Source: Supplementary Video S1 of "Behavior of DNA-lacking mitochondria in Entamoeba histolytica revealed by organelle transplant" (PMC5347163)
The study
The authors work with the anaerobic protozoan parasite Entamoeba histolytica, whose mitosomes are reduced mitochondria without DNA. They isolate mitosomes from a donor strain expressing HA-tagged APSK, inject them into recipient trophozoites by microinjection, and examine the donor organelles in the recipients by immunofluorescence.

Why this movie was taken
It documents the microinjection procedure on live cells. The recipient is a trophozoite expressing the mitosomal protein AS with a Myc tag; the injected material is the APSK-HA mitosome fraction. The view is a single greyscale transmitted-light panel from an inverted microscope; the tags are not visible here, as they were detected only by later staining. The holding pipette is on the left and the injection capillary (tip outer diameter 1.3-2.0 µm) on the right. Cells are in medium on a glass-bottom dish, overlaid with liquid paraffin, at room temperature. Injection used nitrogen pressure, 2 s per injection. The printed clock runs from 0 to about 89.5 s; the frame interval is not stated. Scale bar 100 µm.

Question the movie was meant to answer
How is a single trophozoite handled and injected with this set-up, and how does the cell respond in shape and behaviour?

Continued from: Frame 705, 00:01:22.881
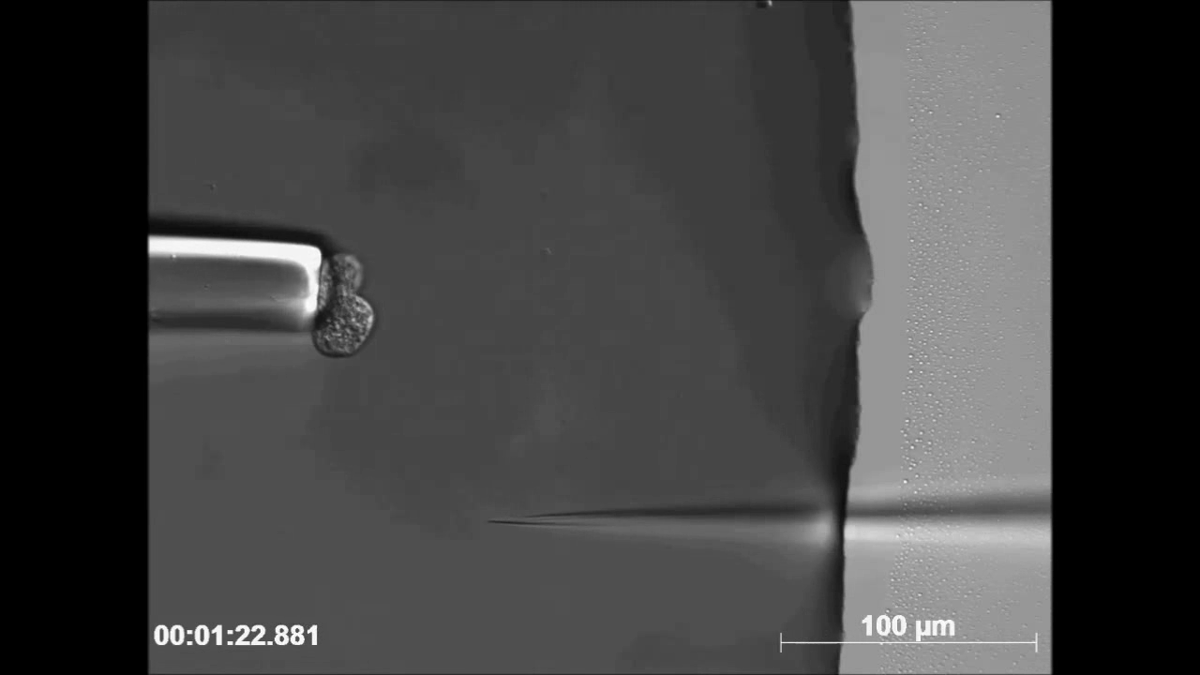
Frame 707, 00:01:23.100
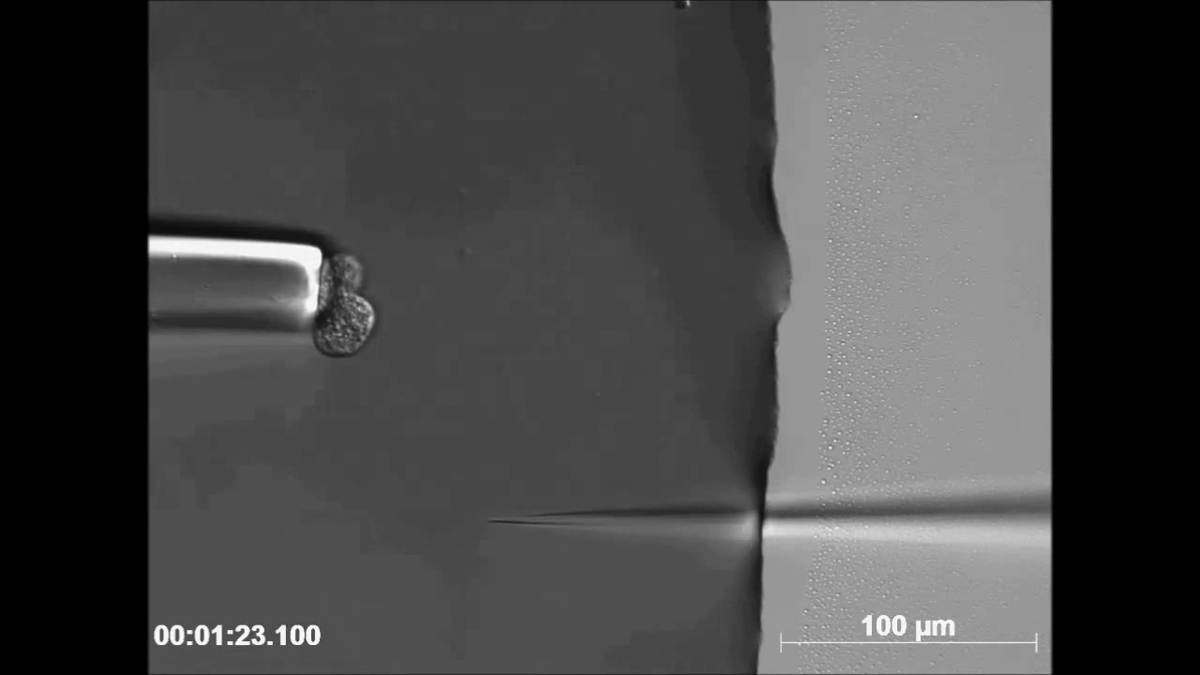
The held trophozoite does not visibly change: it stays at the holding pipette with its granule-filled rim-side lobe about 24 µm across, the same narrow waist and no spilled granules. The dish travels another 31 µm or so in 0.22 s (roughly 145 µm/s), while the cell and both glass tools stay put. The hold therefore continues to resist drag, with neither the lobe nor the waist stretched downstream. Streaming through the waist took seconds earlier, so this brief pause does not show that endoplasmic flow has stopped.

The presumed medium edge keeps its bulge and moves in step with the small droplets beyond it and a speck on the cell's side. This fits a drop margin pinned to the glass and carried with the dish, rather than medium spreading or retreating. The edge is now about 160 µm from the cell, so the trophozoite remains well inside the medium. Nothing here bears on whether mitosomes were delivered.

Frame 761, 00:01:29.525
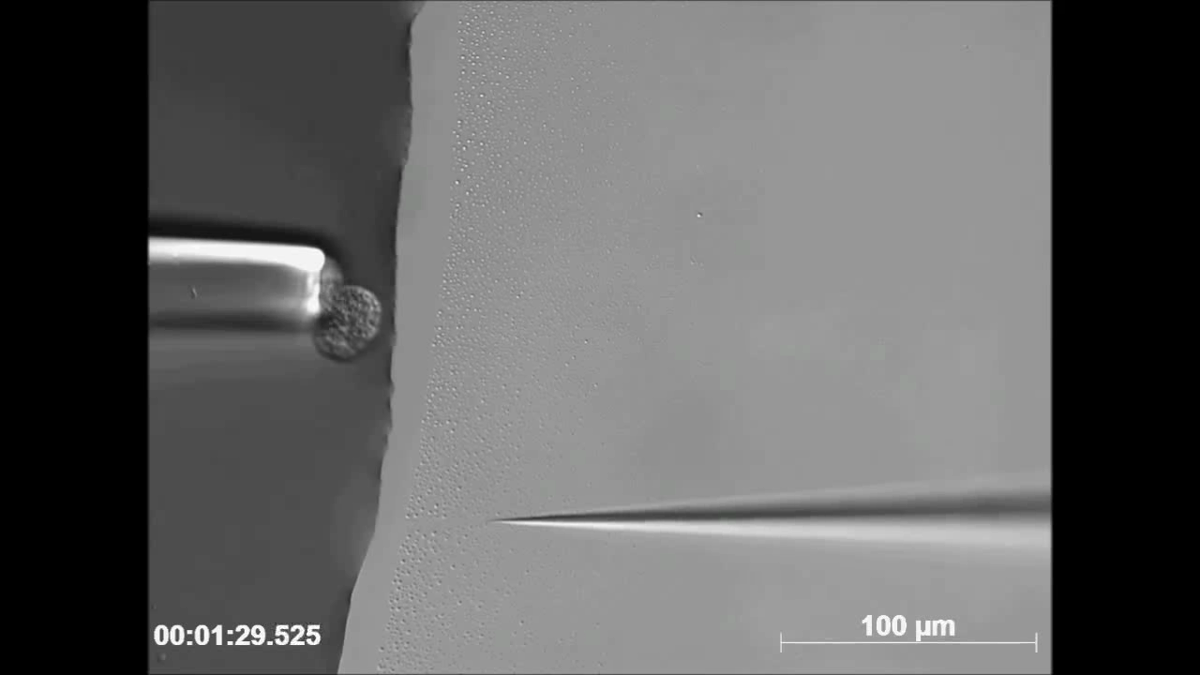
The held trophozoite has now moved nearly all of its endoplasm into the rim-side lobe, completing the streaming that began several seconds earlier. The smaller body shrinks to a mostly granule-free remnant against the glass, while the lobe rounds up and widens from about 24 to 26 µm. That is roughly what merging the two volumes would give, so contents are probably being transferred rather than lost. The remnant's cortex is likely contracting, much as the rear of a crawling amoeba does, although its blur part-way through and turning partly behind the rim could exaggerate its shrinkage. The cell remains intact and apparently motile about 24 s after being pierced and 15 s after the capillary left it, though longer-term survival is untested here.

The hold also survives the pipette's up-and-down movement, which carries the cell with it. The dish, with interruptions, brings the presumed medium edge to about 5 µm from the cell, leaving the capillary tip outside. This matches the authors' practice of setting injected cells down at the periphery of the medium, so release there is probably next, but the cell has not crossed the boundary or been let go. Mitosome delivery remains unseen.

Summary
The *E. histolytica* trophozoites move by blebbing: actomyosin probably pressurises the cell, clear lobes bulge where membrane leaves the cortex, and granular endoplasm follows. Free cells remodel this way within seconds, while most of their displacement is dish movement. Early contacts with the holding pipette fail (about 6 to 21 s), though one cell briefly forms a thin surface tether (19.5 to 19.7 s). Another cell meets the mouth at about 23 s, blebs there at 24.7 to 26.4 s, is pressed and released repeatedly by dish movements (36 to 45 s), then follows the pipette rather than the dish (45.8 s) and is alone by 47.8 s. It stays compact and smooth until the injection capillary reaches it at 64.8 s. The tip crosses its edge at 65.0 to 65.5 s, lies about 11 µm deep for some 5 s, and is out by 74.1 s. A clear bleb appears at about 69.2 s and a second, at the pipette's rim, is obvious by 75.3 s. From about 76.6 s endoplasm streams into that second lobe, leaving a mostly granule-free remnant by 89.5 s. The cell stays intact and held as the presumed medium edge approaches.

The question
The movie largely answers this. Handling is clear: dish and pipette movements bring a trophozoite to the holding pipette, probably suction secures it, repeated pressing probably helps free it from the dish, and the capillary enters from the opposite side. Piercing is visible, because the tip lies among the granules and the surface clings to it on withdrawal. Injection of fluid is not: no clear swelling or burst of granule movement marks it. The shape response is little indentation, blebs from 69.2 s and near-complete transfer of endoplasm by 89.5 s, without visible leakage or collapse. It cannot be attributed to injection, since untouched cells, and this cell before injection, made similar blebs. The final approach to the medium's edge fits the authors' placing of injected cells at its periphery. Mitosome delivery and long-term survival are not shown here; in the companion Video S2 an injected trophozoite divides after several hours.

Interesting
First, the thread at 19.5 to 19.7 s lengthens at close to 20 µm/s, holds its length when the pull stops and disappears by 21.7 s, which suggests a membrane tether and a surface reserve. I am moderately sure. Optical tweezers with membrane and actin labels could measure its force and composition.

Second, the captured cell blebs against the pipette at about 25 s, shows no obvious bleb from 45.8 s to 69 s, then forms one about 4 s after being pierced, with the tip still inside. Wounding, calcium entry or pressure may trigger cortical detachment, but spontaneous motility is equally possible, so my confidence in causation is low. Held cells could be compared after no contact, touch, piercing alone and buffer injection, with calcium and actin reporters and myosin inhibition.

Third, one uninjected cell is about 50 µm long, roughly twice most others, with a small companion beside it from 0 to at least 45 s. It could be multinucleate or polyploid, or the pair could reflect unequal division. My confidence is low, since no nucleus or division is visible. DNA staining and longer lineage imaging would test this.

